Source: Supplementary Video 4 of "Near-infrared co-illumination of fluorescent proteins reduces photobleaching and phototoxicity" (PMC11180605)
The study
The authors add continuous-wave near-infrared light (about 900 nm) to the visible light used to excite fluorescent proteins, and test in purified protein, mammalian cells and bacteria whether this changes photobleaching and light damage to cells.

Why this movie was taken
It is part of the bacterial growth assay, in which microcolony growth serves as the readout of light damage. E. coli MG1655 expressing the yellow fluorescent protein YPet grow on agarose pads (minimal medium with casamino acids) at 37 °C. The images are phase contrast, taken with white light of negligible intensity; YPet fluorescence is not shown, and cells appear dark on a grey background. Three panels, one microcolony each: left, 517 nm alone (1.2 W/cm2); middle, 517 nm plus 885 nm (0.8 kW/cm2); right, control without 517-nm or 885-nm illumination. Light exposures were 2 s every 4 min. The printed clock runs from 0 to 92 min over 24 frames, about 4 min apart. Scale bar 5 µm.

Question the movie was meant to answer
How do the microcolonies grow over time under each of the three illumination conditions, and do they differ?

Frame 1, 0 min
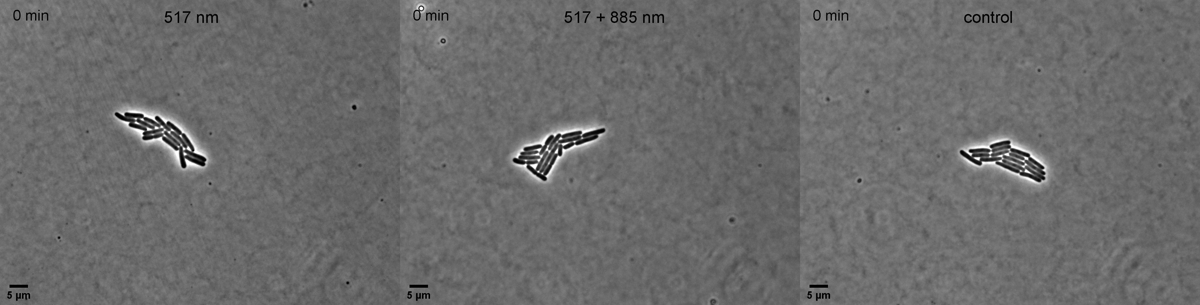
Three E. coli microcolonies are starting the assay as small single-layered clusters, each probably descended from one or a few founder cells that have already divided several times on the pad. Each rod elongates by inserting new peptidoglycan along its side walls, then an FtsZ-directed septum splits it at midcell. With nutrients plentiful, biomass should rise exponentially, so anything that harms metabolism, membranes or DNA should slow the spread of the colony.

The suspected harm comes through YPet. Light at 517 nm excites it, and some excited molecules probably enter long-lived triplet states that can pass energy or electrons to oxygen, producing reactive species. Light at 885 nm might empty those states, or it could add heat and stress of its own; the growth comparison tests the net effect on the cells.

At this point all three colonies look healthy, with roughly 16 to 20 cells each and covered areas within about 5% of one another. In the 517-nm colony the rods are dark, as expected for intact, dense cytoplasm, and lie side by side or end to end. A pale notch partway along one rod suggests a division under way. No filaments or ghost-like lysed cells are evident, so the colonies begin from comparable states, though one frame cannot show their growth rates.

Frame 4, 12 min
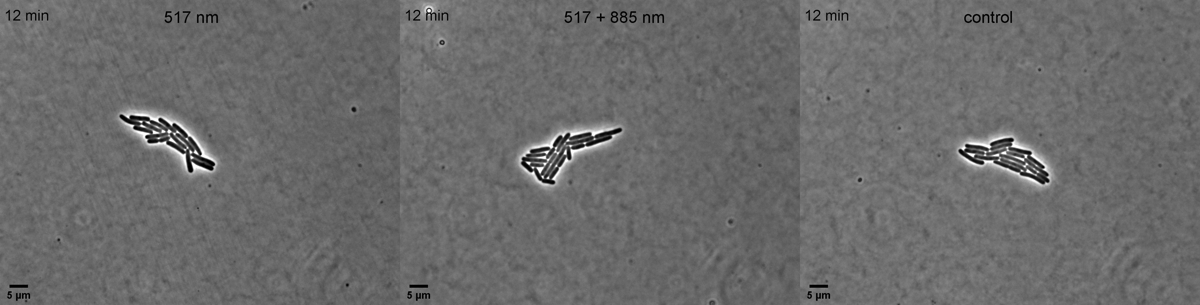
Growth has already begun to slow in the 517-nm colony, after only a few 2-s exposures. Over 12 min it covers about 10% more area, against 15–16% for the 517 + 885 nm colony and the control. The three nearly match over the first 4 min, but by the last 4 min the 517-nm colony adds only 2–3% while the others each add nearly 5%. No cell pales or lyses, so the first effect is reduced side-wall elongation and not rupture. With one colony per condition, a chance difference in growth rate remains possible.

In the control, some rods pinch at midcell, so its division cycle is running. The 517 + 885 nm colony extends most from end to end, about 9% against 7% in the control, but its arm of rods lined up tip to tip adds their elongation along one axis. By area it grows no faster than the control.

That colony also shows growth becoming mechanical force. At its base, two rods lying nearly in line bend into a sharper angle between 8 and 12 min as the outer one swings around. Elongating neighbours probably push against them while adhesion and friction with the pad resist sliding, so the chain buckles at its weak cell-cell junction.

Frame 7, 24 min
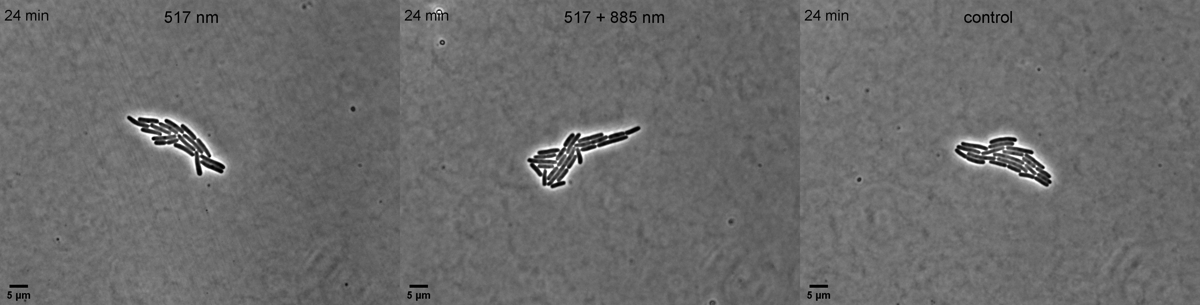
The colonies are now clearly diverging: elongation in the 517-nm cells keeps slowing, while the other two hold their pace. Over 12 min the 517-nm colony covers only about 6% more area, against 15–16% for both others, and its rate in the last 4 min is about a third of theirs. End to end it gains about 3%, the control about 7% and the 517 + 885 nm colony about 10%, whose tip-to-tip arm still exaggerates its growth. No new septum is clear in the 517-nm rods. The control meanwhile completes several divisions, including one along its lower flank.

In the 517 + 885 nm colony, the arm's end cell now stands apart across a distinct gap, so division has probably finished there. At the colony's base, the hinged outer rod continues to swing, consistent with pressure from growing neighbours.

The 517-nm rods stay dark and intact, which argues against gross membrane rupture. YPet-generated reactive oxygen may instead be slowing metabolism or envelope synthesis. The 885-nm light may be reducing that damage, and at least it adds no measurable growth penalty. With one colony per condition, chance differences in growth rate remain possible.

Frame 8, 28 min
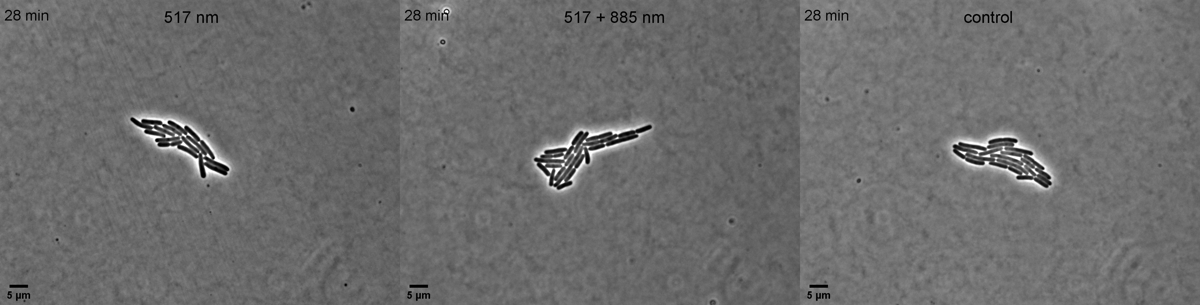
Growth continues in the control and 517 + 885 nm colonies, while the 517-nm colony approaches arrest. It gains only about 1% in area over 4 min, against about 5% in each of the others. Its rods keep almost the same lengths and packing and show no clear new division; the whole cluster shifts without spreading, so that shift is drift or sliding rather than growth. End to end the 517 + 885 nm colony gains roughly 5%, again mostly along its tip-to-tip arm, and the control about 4%.

In the control, a rod on the colony's flank, one of two daughters just separated, pivots at its junction with the next cell, so its free pole swings outward. Elongating neighbours probably push it aside, turning growth along cell axes into widening of the colony.

The 517-nm cells are still dark and unlysed, so the stall looks like inhibited growth, not gross loss of cytoplasm. These images cannot show whether respiration, protein synthesis or wall assembly is limiting, or whether the arrest is reversible.

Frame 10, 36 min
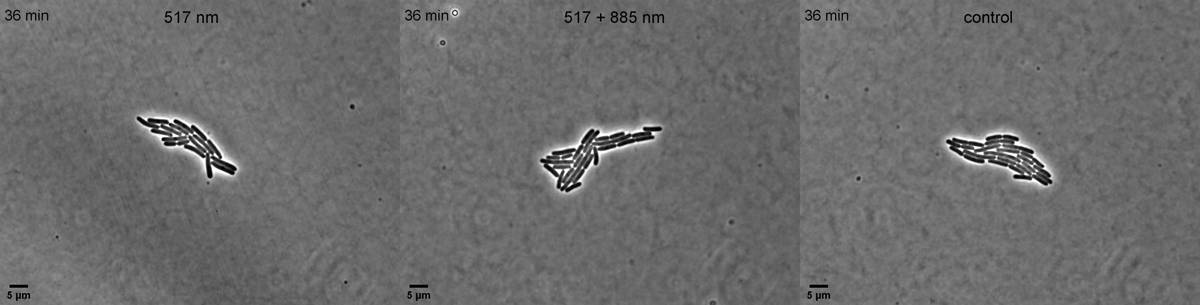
Growth in the 517-nm colony is now close to zero, while the other two expand equally. Over 8 min the 517-nm colony adds about 2% to its area, against about 10% for both the control and the 517 + 885 nm colony. Its rods hold almost the same arrangement. They remain dark and unlysed, so inhibited growth still fits better than gross envelope failure, with no sign of recovery so far.

The control lengthens by about 8% as its tip rods extend outward, and a rod on its upper flank pinches and divides. The 517 + 885 nm colony gains only about 3% along its long axis but broadens at its base, so end-to-end length understates its growth. The long lower rod of its arm also divides, a pale gap opening at its middle by 36 min. At this stage the added 885-nm light costs these cells no measurable growth.

The arm's terminal rod pivots at the junction with its neighbour by 32 min, then holds its new angle. Elongation behind it probably built up compression until this weak post-division contact gave way against pad friction.

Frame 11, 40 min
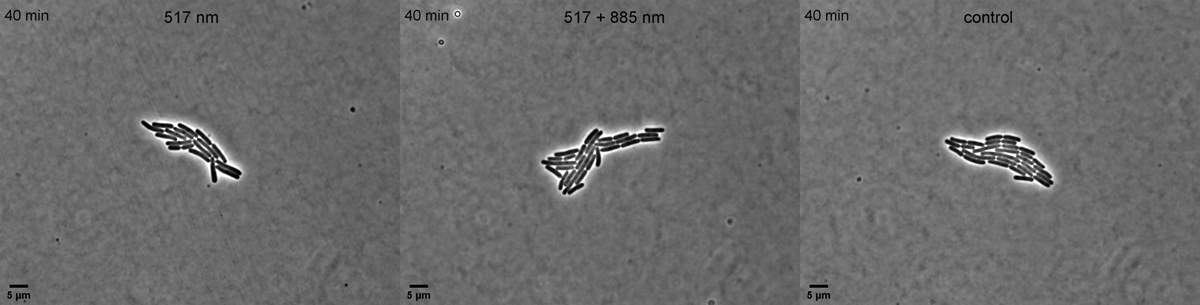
Elongation in the 517-nm colony is now at or below what one 4-min step can resolve, under 1% in area. Several rods at its upper end keep their lengths to within a few percent, and the same cells touch the same neighbours, with no clear new septum. The whole cluster moves without spreading, which rules out growth pressure as the cause; pad movement or passive sliding is more likely. The rods remain dark, so their cytoplasm is retained while biomass synthesis or wall expansion is held down. Repeated exposures may be renewing the damage before repair catches up, though this is a guess.

The control gains only about 2% end to end but 5–6% in area, so its growth goes mostly into widening. The 517 + 885 nm colony adds about 4% in area, and a rod near the end of its arm now reaches farther alongside the terminal cell, so the arm thickens as well as lengthens. Cells there are probably slipping past one another as they elongate, which again makes colony length an underestimate of growth. The contrast with 517 nm alone persists.

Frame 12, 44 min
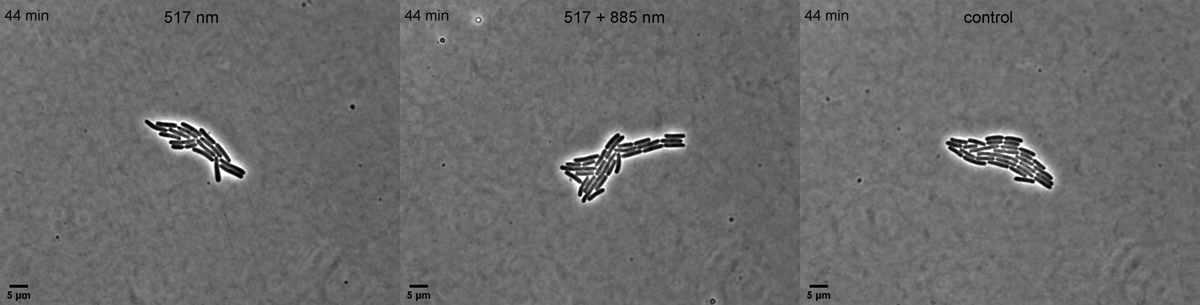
Elongation in the 517 + 885 nm colony continues and is being taken up by cells sliding past each other. At the end of the arm, the two lower rods advance along the uppermost one, so tips that were staggered are now nearly flush and the three lie more parallel. The colony gains only about 2% end to end, yet its area rises by about 5%. Growth behind the end rods probably drives them forward at different rates, while contact with neighbours aligns them. The colony's larger bodily shift leaves its shape almost intact, so it is drift rather than expansion.

The control also adds nearly 5% in area although its end-to-end length does not increase; its cells are widening the colony and growth has not paused. The 517-nm colony adds nothing measurable, so this interval strengthens the contrast. Its rods stay dark, with no recovery, lysis or clear new division. The one constriction present at the start has, however, opened into a clear pale gap between two cells, so a septum already begun was probably completed slowly while elongation failed.

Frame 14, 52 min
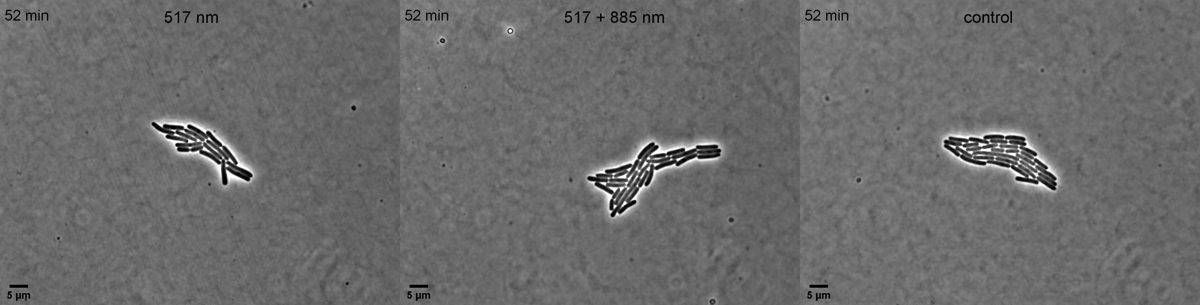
The 517 + 885 nm and control colonies keep growing at nearly the same rate, while the 517-nm colony stays arrested. Over 8 min the co-illuminated colony adds about 9% to its area and the control about 10%; each lengthens by about 6%, and the base of the co-illuminated colony also broadens. Its growth is therefore shared between the arm and the rest of the colony.

Compression in the arm is now released partway along it. Two lower rods still lie nearly in line at 48 min, but by 52 min their touching poles have slipped apart sideways and the outer rod has tilted. Elongation on both sides probably overcame this weak pole-to-pole contact. Beyond it, the two lower end rods have pushed slightly past the uppermost one.

The 517-nm rods stay dark and unlysed, keep their arrangement, and gain less than 1%. Similar expansion in the other two colonies fits 885-nm protection, though with one colony each.

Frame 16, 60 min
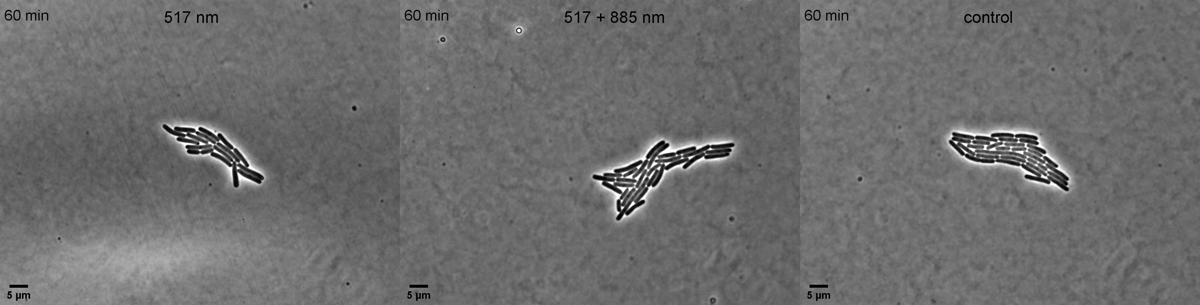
The 517-nm cells have stopped elongating individually, so the arrest is a block on growth itself and not only on division. Single rods at the colony's upper end keep their lengths to within a few percent over 8 min, and no clear septum appears. In E. coli, an SOS response to DNA damage typically lets SulA block FtsZ while elongation continues, giving filaments. After roughly half an hour of stall none have formed, so damage limited to division is unlikely. More probably, energy supply, protein synthesis or wall assembly is failing, though the rods remain dark and unlysed.

The control lengthens by about 6%, and the 517 + 885 nm colony by about 5%, with its base broadening by perhaps 8%. By 60 min, the end rods of the 517 + 885 nm colony's arm have tilted together and the uppermost now reaches slightly farthest, reversing the earlier lead of the lower two. Uneven pushing by elongating cells behind them probably keeps reordering these tips.

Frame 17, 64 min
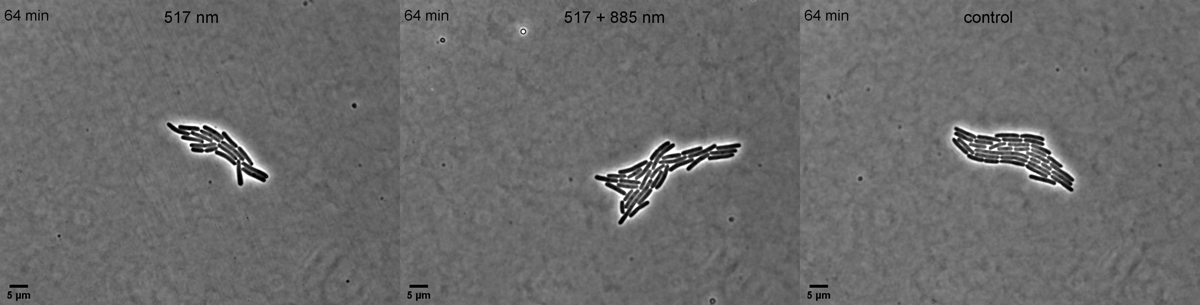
The 517-nm colony is mechanically as well as metabolically quiet: without elongation, its cells no longer push on one another. At its upper end, the curved outermost rod keeps the same bend around its neighbour, and the adjacent rods keep their lengths to within a few percent. The cluster shifts as a unit, so this is still drift. The rods remain dark with no visible ghosts, and the bright patch beside the colony at 60 min, gone by 64 min, was uneven background illumination, not leaked cell material. The cells could be dormant, repairing or dead, because a dead cell with an intact envelope can stay dark in phase contrast.

The other two colonies each gain roughly 3–4% end to end and 4–5% in area in this one step, and the 517 + 885 nm colony also spreads across its base. Its wall synthesis therefore remains active despite receiving the same 517-nm exposures. Protection by 885-nm light remains the simplest reading, but the images cannot show whether less reactive oxygen is the cause.

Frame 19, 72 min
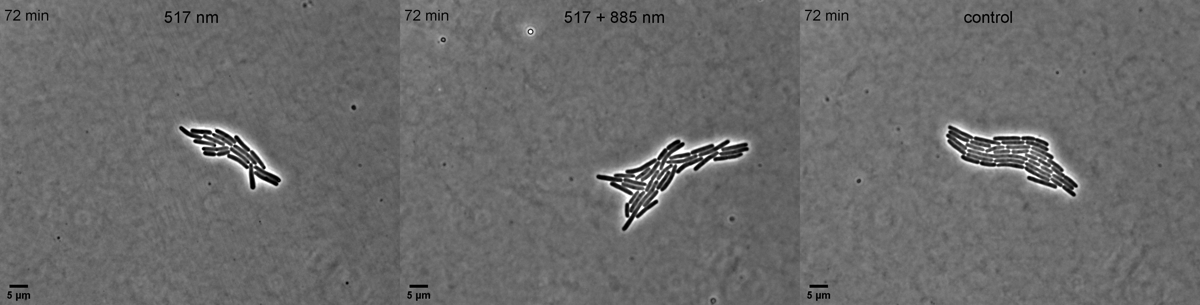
The control and 517 + 885 nm cells keep building wall and pushing outward at equal rates, while the 517-nm cells show no measurable growth. Over 8 min both growing colonies add about 10% to their area. The control gains about 9% end to end, and the rods at its blunt end extend into a more parallel stack, probably aligned by contact as they elongate.

The 517 + 885 nm colony gains only about 4% end to end because more of its growth goes sideways. Near the end of its arm, a tilted rod's outer pole pushes out through the arm's upper flank, beside the bases of the terminal cells, by 68 min and projects farther by 72 min. Growth behind it is probably wedging it between neighbours. Since area keeps pace with the control, the smaller gain in length reflects colony shape and gives no evidence of incomplete protection so far.

In the 517-nm colony, even the rod that juts freely from the flank keeps its length and angle. With few neighbours to confine it, crowding is an unlikely cause of its arrest. All the rods stay dark, with no visible lysis or recovery.

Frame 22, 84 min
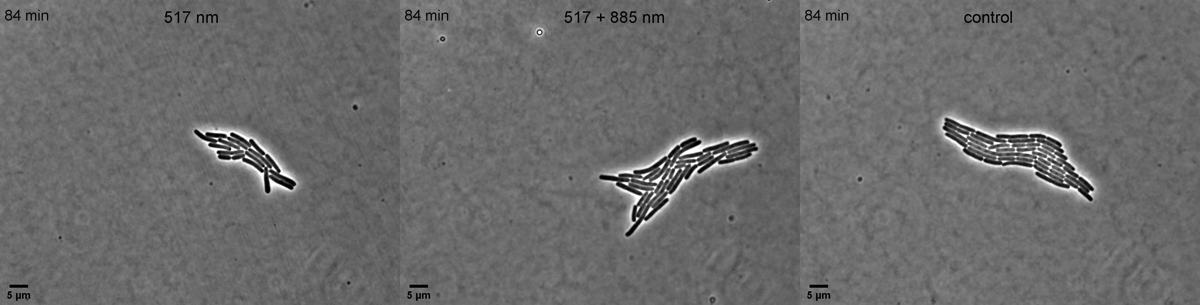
The control cells keep elongating steadily, while the 517-nm cells stay arrested. The control gains about 16% end to end and 17% in area in three similar steps, with no sign that crowding or nutrient depletion is limiting it.

The 517 + 885 nm colony is still growing, but for the first time it falls measurably behind, adding about 13% in area. It gains only about 4% between its outermost tips. A rod at its upper flank pushes outward, widening the span from there to the base by roughly 15%, and the previously tilted rod near the arm's end swings back among its neighbours, so the terminal cells lie more parallel. Growth behind them is probably closing gaps and packing cells. Residual light damage could explain the slight slowing, as could variation between colonies; the images support substantial rather than demonstrably complete protection.

In the 517-nm colony, individual rods and their contacts are unchanged. Its inner rods look paler than the edge rods, but steadily so, and control interiors look similar; this is probably phase-contrast shading rather than cytoplasm loss. Persistent arrest without recovery fits lasting damage, though viability is untested.

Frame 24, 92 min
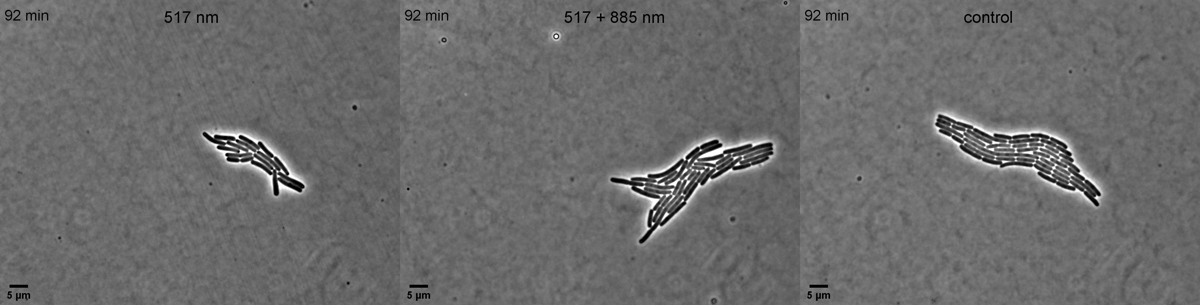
The assay ends with wall growth still active in the control and 517 + 885 nm colonies, and none measurable in the 517-nm colony. The control gains about 9% end to end and 11% in area in 8 min. A long rod on its upper flank divides, and on its lower flank a rod's pole is squeezed farther out of line, a sign of pressure inside the colony.

The 517 + 885 nm colony lengthens only about 3% but adds about 8% in area, and the end rods of its arm slide until their tips are nearly flush. Rearrangement therefore hides much of its biomass gain from the length, yet its area growth also remains a little slower than the control's.

The 517-nm rods shift together, keeping their lengths and contacts. About 17 are present, as at the start, dark and unlysed, against roughly 40 in the 517 + 885 nm colony and 50 in the control. Adding 885-nm light thus largely preserved growth here, probably by limiting YPet-driven damage; with one colony each, the mechanism and the 517-nm cells' viability stay untested.

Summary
E. coli rods elongate by inserting new side wall, divide at midcell and push on their neighbours, so healthy colonies spread. All three colonies began at 0 min with roughly 16 to 20 cells and similar area. The 517-nm colony lagged by 12 min, having gained about 10% in area against 15–16% in the others. Its rate fell step by step to about a third of theirs by 24 min and to nothing measurable after about 44 min. It gained about 22% in area and 11% in length overall; one division already under way was slowly completed, with no other division clearly resolved and no filament or lysis. Arrest without filaments fits failing biosynthesis or energy supply better than a division block alone, probably from YPet-generated reactive species.

The other colonies kept growing to 92 min, the control to about 3.1 times its starting area (roughly 50 cells) and the 517 + 885 nm colony to about 2.8 times (roughly 40). Both doubled in area about every 57–60 min until 72 min; thereafter the co-illuminated colony grew somewhat more slowly. In both, elongation bent, slid and realigned rods. The bodily shift of the arrested colony is drift, not growth.

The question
The colonies differ. Under 517 nm alone, growth slowed within 12 min and was unmeasurable after about 44 min; with added 885-nm light, the colony grew like the control until about 72 min and only modestly slower afterward. The movie shows this contrast clearly: 0 min gives similar starts, 12 and 24 min the early divergence, 44 and 64 min the arrest, and 92 min the outcome. Whether 885-nm protection is complete is answered only partly. Between 72 and 92 min the co-illuminated colony gained about 22% in area and the control about 30%, which could be residual damage or colony-to-colony variation. The control's greater length mostly reflects its unbranched shape. With one colony each, random variation remains, and neither the mechanism nor a YPet requirement is shown. In other work, E. coli imaged with 514-nm excitation grew more slowly but did not stop (PMC7193368), under different exposures.

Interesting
First, the 517-nm colony's growth rate fell gradually from the first exposures, with no sharp onset. Damage may accumulate, each exposure removing some growth capacity until repair cannot keep up. I am confident of the gradual decline, less of its cause. Single-cell growth rates across exposure doses would test it.

Second, the arrested rods stayed dark, unlysed and unfilamented. They could be dormant, repairing or dead with intact envelopes; I am confident of the appearance only. Stopping the light and following regrowth, with propidium iodide, a membrane-potential dye and an SOS reporter, would separate these.

Third, the 517 + 885 nm colony stayed branched, whereas the control became a compact, aligned band. Founder arrangement probably explains this, since the colonies already differed at 0 min, but residual light stress or heating might alter adhesion or wall mechanics. My confidence in a light effect is low. Segmenting many colonies matched for starting shape, including an 885-nm-only condition, would test it and show whether the late slowing is real.

